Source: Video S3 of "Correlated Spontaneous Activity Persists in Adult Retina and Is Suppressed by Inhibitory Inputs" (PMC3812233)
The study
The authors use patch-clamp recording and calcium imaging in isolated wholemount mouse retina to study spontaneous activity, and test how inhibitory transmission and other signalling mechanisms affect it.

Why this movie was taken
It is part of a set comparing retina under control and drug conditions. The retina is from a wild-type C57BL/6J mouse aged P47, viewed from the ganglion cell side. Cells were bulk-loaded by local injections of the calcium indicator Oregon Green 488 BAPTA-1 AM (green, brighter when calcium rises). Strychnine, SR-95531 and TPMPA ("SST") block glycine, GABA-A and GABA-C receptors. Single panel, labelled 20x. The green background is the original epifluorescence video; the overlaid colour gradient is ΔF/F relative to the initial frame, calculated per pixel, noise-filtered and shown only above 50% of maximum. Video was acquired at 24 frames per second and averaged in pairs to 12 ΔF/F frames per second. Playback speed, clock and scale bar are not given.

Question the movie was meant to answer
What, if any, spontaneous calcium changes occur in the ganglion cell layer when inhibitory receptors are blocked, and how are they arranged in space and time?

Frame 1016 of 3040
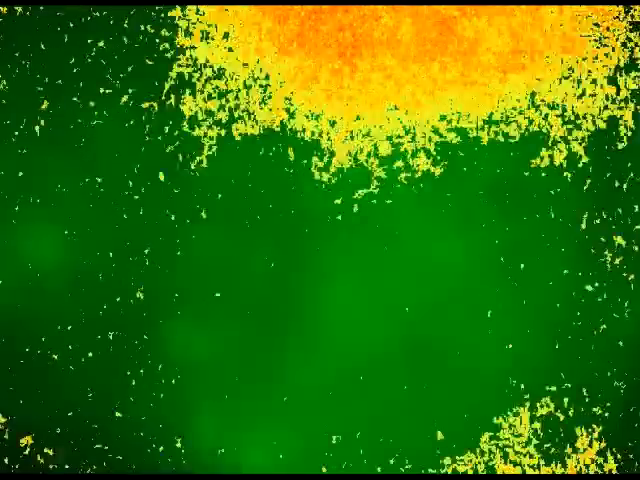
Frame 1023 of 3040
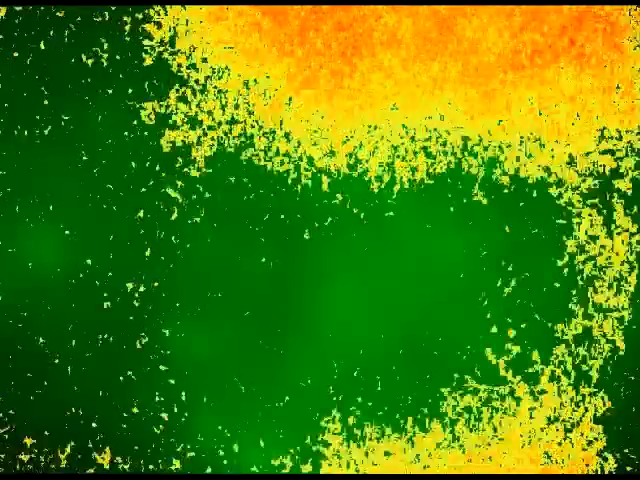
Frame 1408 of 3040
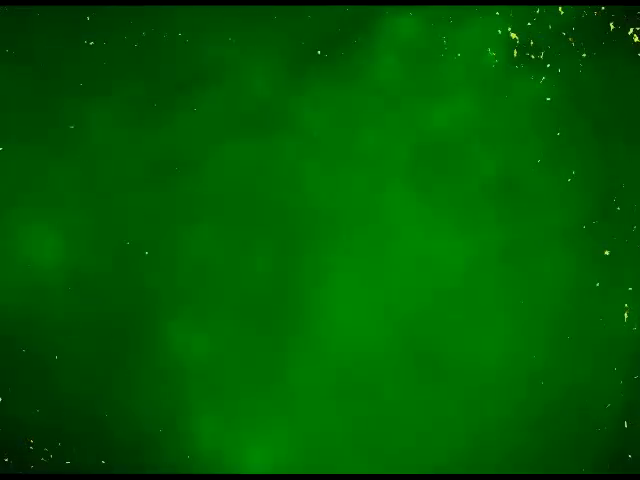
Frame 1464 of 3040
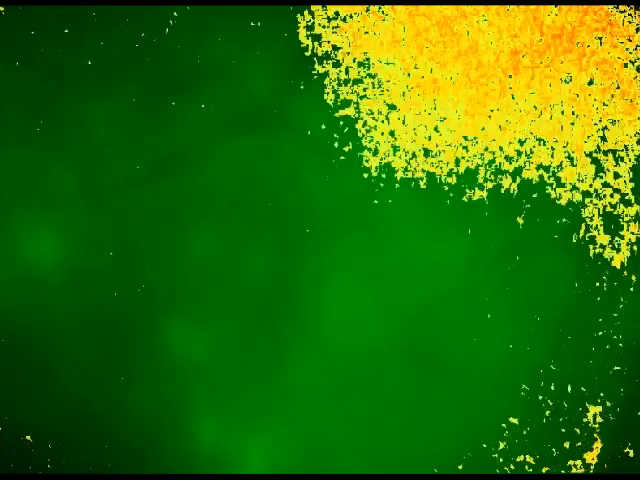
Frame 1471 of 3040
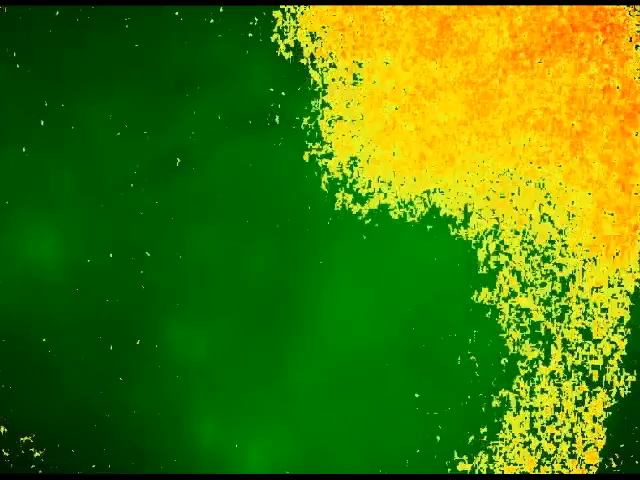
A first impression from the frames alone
One event may circulate around the field and return toward its origin (possible re-entry). The flank sheet is strongly active at 1476. By 1563 it is fragmenting while a compact, smooth-edged dome of higher calcium stands at the opposite margin. At 1650 the far flank is densely active, with a sharp, convex nose pushing into the centre, and the original side is silent. At 1737 the far flank is breaking up while a new patch lies near the corner where the event began. The order flank, opposite margin, far flank, corner resembles circulation around a recovering core rather than one front passing through. Re-entry is inference: weak signal at the entry margin by 1563 suggests that two arms may have run around the centre, and the corner patch may be one of its usual independent starts. If real, the mature disinhibited sheet could re-excite itself without a fresh start.

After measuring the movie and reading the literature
A second wave front re-entered just-used retinal tissue
In one of seven large activity waves in an adult mouse retina with inhibition blocked, a new front that came in from the opposite upper edge swept back about six seconds later over a small patch the wave had just excited, but the apparent circling of a single wave around the view is not borne out.

First, the test that went against the idea. If one wave circled the field, the front that finally pushes back past the midline should come from the lower dome. Tracing onset times backwards from the re-excited patch, 0 or 1 of 332 blocks lead to the dome; most lead to the top or top-left edge. The same tracing sends lower-left blocks to the dome, 180 of 180, so it can find that source when it applies. Just left of the patch the front moves right and down, not up as a clockwise turn needs.

What was seen is still unusual, in 1 of 7 large events. A sheet fills the right half and stalls near the midline. A dome, joined to the sheet's lower end when it appears, spreads up and left. A separate front enters at the top-left at 1555 and runs right. The two meet in the left half. The upper front then enters tissue used before: 7.7% of the field is on twice, 144 frames apart, about 6 s if the clip matches the paper's 12 s figure. The patch holds over seven threshold pairs at 189-369 blocks, against at most 25 in the six other events. Raw green fell by more than half there and rose again, without reaching rest.

The return to the starting corner is not borne out. The late corner patch lies about 100 px from the nose, in a spot that lights up 18 times.

Cause is untested. I looked for a refractory border where the first front stalled and found none: tissue just inside and just outside the edge had rested equally long in four events. Early switching-off of the patch does not explain it either, since tissue below it went off sooner and stayed silent. A winding test gave a rotation-like signal, but also did so in other events. Whether the top-left front was the same wave returning outside the field or a fresh one cannot be told from this view.

It did not repeat in 5 other movies. The fairest, inhibition block alone at higher power, has nine waves and no local interval under 200 frames, though in a much smaller field. TTX has only three waves; TBOA was too dim to test.

The authors plot this event in Fig. 3B as wave propagation, without describing the second front or the re-excitation. Models predict retinal spirals and disinhibited cortex shows them, but this event is better read as two meeting fronts, so I score it low.

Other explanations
1. One wave re-enters by a route outside the field, about 0.2. FOR: entries follow in order bottom, bottom-left, top-left; dome joined to the stalled sheet. AGAINST: no path visible; bottom margin can fire alone (415). Cannot be settled here.

2. One front circulates inside the field around a core, under 0.05. FOR: ring order and a same-sign winding near (300,325) at 1573-1645. AGAINST: back-trace and direction above; a 36-54 frame jump in the tight ring; right and lower right never re-excited; winding also found in other events' tails (1120-1160, 2210-2280, 2590-2650).

3. Mirror-image arms of the first sheet that collide: partly right, since two fronts do meet. AGAINST as a full account: the upper one starts at the left corner, with only a thin band along the top edge linking it to the sheet (1555-1579), and goes on into used tissue.

4. Corner patch is the returning wave: under 0.05.

5. Display artefact: under 0.05. AGAINST: threshold checks, raw green, and Fig. 3B without cutoff. Caveat: with recovery only partial, the patch is a clear second rise, not a return to rest.

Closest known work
Nearest, opened: PMC3812233 (source), Fig. 3B shows the same event. Left as new: only the measurement that 7.7% of the field is excited twice about 6 s apart, and that the second front comes from the top-left.
PMC4256014 (opened by keyword): model of developing cholinergic waves; borders set by refractory tissue, spirals when recovery is fast. Differs: model, other age and transmitter; my local refractory test did not show such a border.
PMC10039524 (opened by keyword): true spiral waves in disinhibited cortex; rotation not shown here.
PMC6508742 (opened by keyword): stage I wave model, about 14 s refractory time; no spiral match.
PMC2098868 and PMC4861735: keyword searches returned no match, so not informative. PMC3882242: abstract only, spreading depression paths set by refractoriness.

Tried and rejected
My first draft favoured a partial re-entrant turn at 0.6; back-tracing and front direction went against it. Local refractory border: null in four events. Phase winding as proof of rotation: not specific. Amplitude: patch peak equal on both passes (1.23, 1.21). Patch switched off slightly earlier than never re-excited right tissue (1561 vs 1579), but tissue directly below it went off at 1549 and was not re-excited, so early recovery does not predict it. Raw green as a full map: unusable under overlay (a check ran out of memory). First count of 28% double-on pixels lacked two-level thresholding; now 420 blocks, 9.9%, including the corner patch. Left-middle plane fit failed (R2 0.10), as expected where fronts meet. Micrometre speeds not used: scale text incomplete.

